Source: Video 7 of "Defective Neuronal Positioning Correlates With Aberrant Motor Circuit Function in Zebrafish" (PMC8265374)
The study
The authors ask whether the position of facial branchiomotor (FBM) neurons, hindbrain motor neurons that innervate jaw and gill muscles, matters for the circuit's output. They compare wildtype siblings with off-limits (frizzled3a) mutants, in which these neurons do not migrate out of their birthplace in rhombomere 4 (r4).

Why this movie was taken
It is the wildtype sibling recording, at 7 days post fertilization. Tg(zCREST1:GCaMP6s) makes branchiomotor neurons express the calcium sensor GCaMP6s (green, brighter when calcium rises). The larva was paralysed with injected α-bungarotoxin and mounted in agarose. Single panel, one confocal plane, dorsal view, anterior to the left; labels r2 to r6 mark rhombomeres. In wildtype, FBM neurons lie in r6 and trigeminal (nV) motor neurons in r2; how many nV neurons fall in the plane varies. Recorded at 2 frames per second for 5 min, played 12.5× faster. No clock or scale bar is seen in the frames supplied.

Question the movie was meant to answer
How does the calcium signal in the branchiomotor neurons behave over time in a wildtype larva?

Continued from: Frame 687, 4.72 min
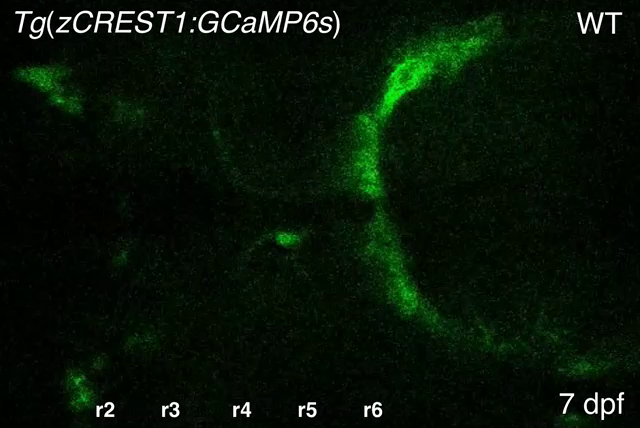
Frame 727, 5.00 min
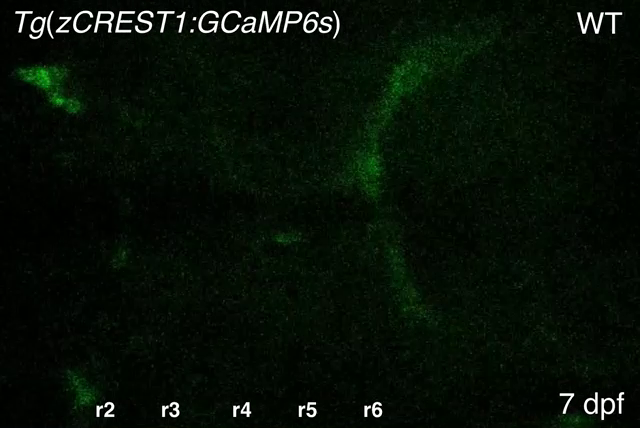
Both FBM pools stop bursting and return to rest, and the recording ends in another pause. Their GCaMP6s signal falls steeply on both sides within about 3 to 5 s, then levels off with no new burst, as expected when premotor drive ends, calcium is cleared and the slow sensor relaxes. The caudolateral strands are nearly gone by 4.81 min, and the r5 cell fades back to its thin resting form.

The ring-shaped cell dims in place yet stays recognisable at 4.81 and 4.95 min, so this decay is real calcium loss and not a loss of focus.

The far-lateral r2 patch on the brighter pool's side, probably nV, fell along with FBM to about 4.80 min, then rose again by about half to 4.92 min while both FBM pools were silent, and its counterpart did not. The same patch had also risen alone during the long FBM rest near 4.1 min. Some trigeminal neurons thus probably fire independently of FBM, though the patch also sharpens, so refocusing could contribute.

Over five minutes, the wildtype FBM pools show repeated, largely bilateral but irregular bursts separated by rests.

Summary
Facial branchiomotor (FBM) neurons, settled in r6 after migrating from r4, drive jaw and gill muscles under premotor command. α-Bungarotoxin blocks the muscles, so the firing reported by GCaMP6s goes on without effective contraction. Both pools repeatedly loaded with calcium within about a second and cleared it over several seconds. The main bursts began at about 0.28, 0.50, 0.63, 0.95, 1.13, 1.51, 2.01, 2.45, 2.65, 2.94, 3.47, 3.60 and 4.70 min, with weaker ones at 1.97, 2.72, 2.81, 3.54, 4.43 and 4.57 min. The longest rests were nearly 30 s before 3.47 min and about 49 s before 4.43 min; the pools were quiet again by 5.00 min. Every clear burst involved both sides, suggesting shared drive. Lateral cells with the caudolateral strands often rose first and medial cells followed, most clearly at 0.28–0.44, 0.95–1.10, 1.51–1.57, 2.45–2.60 and 3.47–3.51 min; other volleys loaded both groups together. Probable trigeminal (nV) patches in r2 joined many bursts but unequally. The pools' outlines and resting brightness changed gradually, so slow tissue drift, perhaps with bleaching, limits brightness comparisons between distant times.

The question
In this wildtype larva, FBM calcium rises and falls repeatedly, together on both sides, in about 19 irregularly spaced recruitments separated by 2 to 49 s. The volleys at 0.50, 1.13, 2.01, 3.60 and 4.71–4.72 min show the strongest joint rises; the times near 0.2, 1.45, 3.31, 4.24 and 5.00 min show the low states. Left and right agree closely: the medial cells' signals correlate at about 0.99 and the lateral cells' at about 0.92. The lopsided look at 4.71 min probably reflects scan order within a frame. The count is approximate, because GCaMP6s fuses close bursts, and amplitude cannot be turned into spike number. The medial r2 cells neither brighten nor jump during bursts, so focus shifts do not explain the rises. The nV answer is weak because few cells lie in the plane. One larva, described alone, cannot show whether position matters.

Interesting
1. Lateral and medial FBM-region cells follow partly separate commands: medial cells can climb while lateral ones empty (0.99–1.10 min), and lateral ones can fire almost alone (4.43, 4.57 min). They may serve different muscles. The lateral group and strands may also include vagal or lateral line efferent neurons, which the zCREST1 enhancer labels (PMC5055392). Confidence is high for separate timing, low for identity. Retrograde labelling from individual muscles with volumetric imaging would test it.

2. A spindle-shaped r5 cell, seen on one side only, follows the medial cells of both r6 pools almost exactly (correlation about 0.97), and has no extra response to lateral bursts. It may be an FBM neuron that stopped short yet joined the medial circuit, a natural test of whether position matters within a normal brain. Confidence is high that it is co-active, moderate that it is FBM, since other r4-born efferent neurons can carry this enhancer's expression (PMC5055392). Photoconverting it to trace its axon would test this.

3. The two far-lateral r2 patches behave differently. The one on the brighter pool's side often rises with FBM medial cells but also rises during FBM silence (near 4.1 and 4.9 min). The one on the dimmer pool's side flares strongly with weak FBM recruitments (1.18–1.24, 1.97, 2.72–2.94 min). Small r2 patches instead follow the lateral bursts. Trigeminal and facial drive may thus be only loosely coupled. Confidence is moderate for the timing and low for cell identity. Volumetric imaging with a calcium-insensitive reference marker would separate firing from focus.

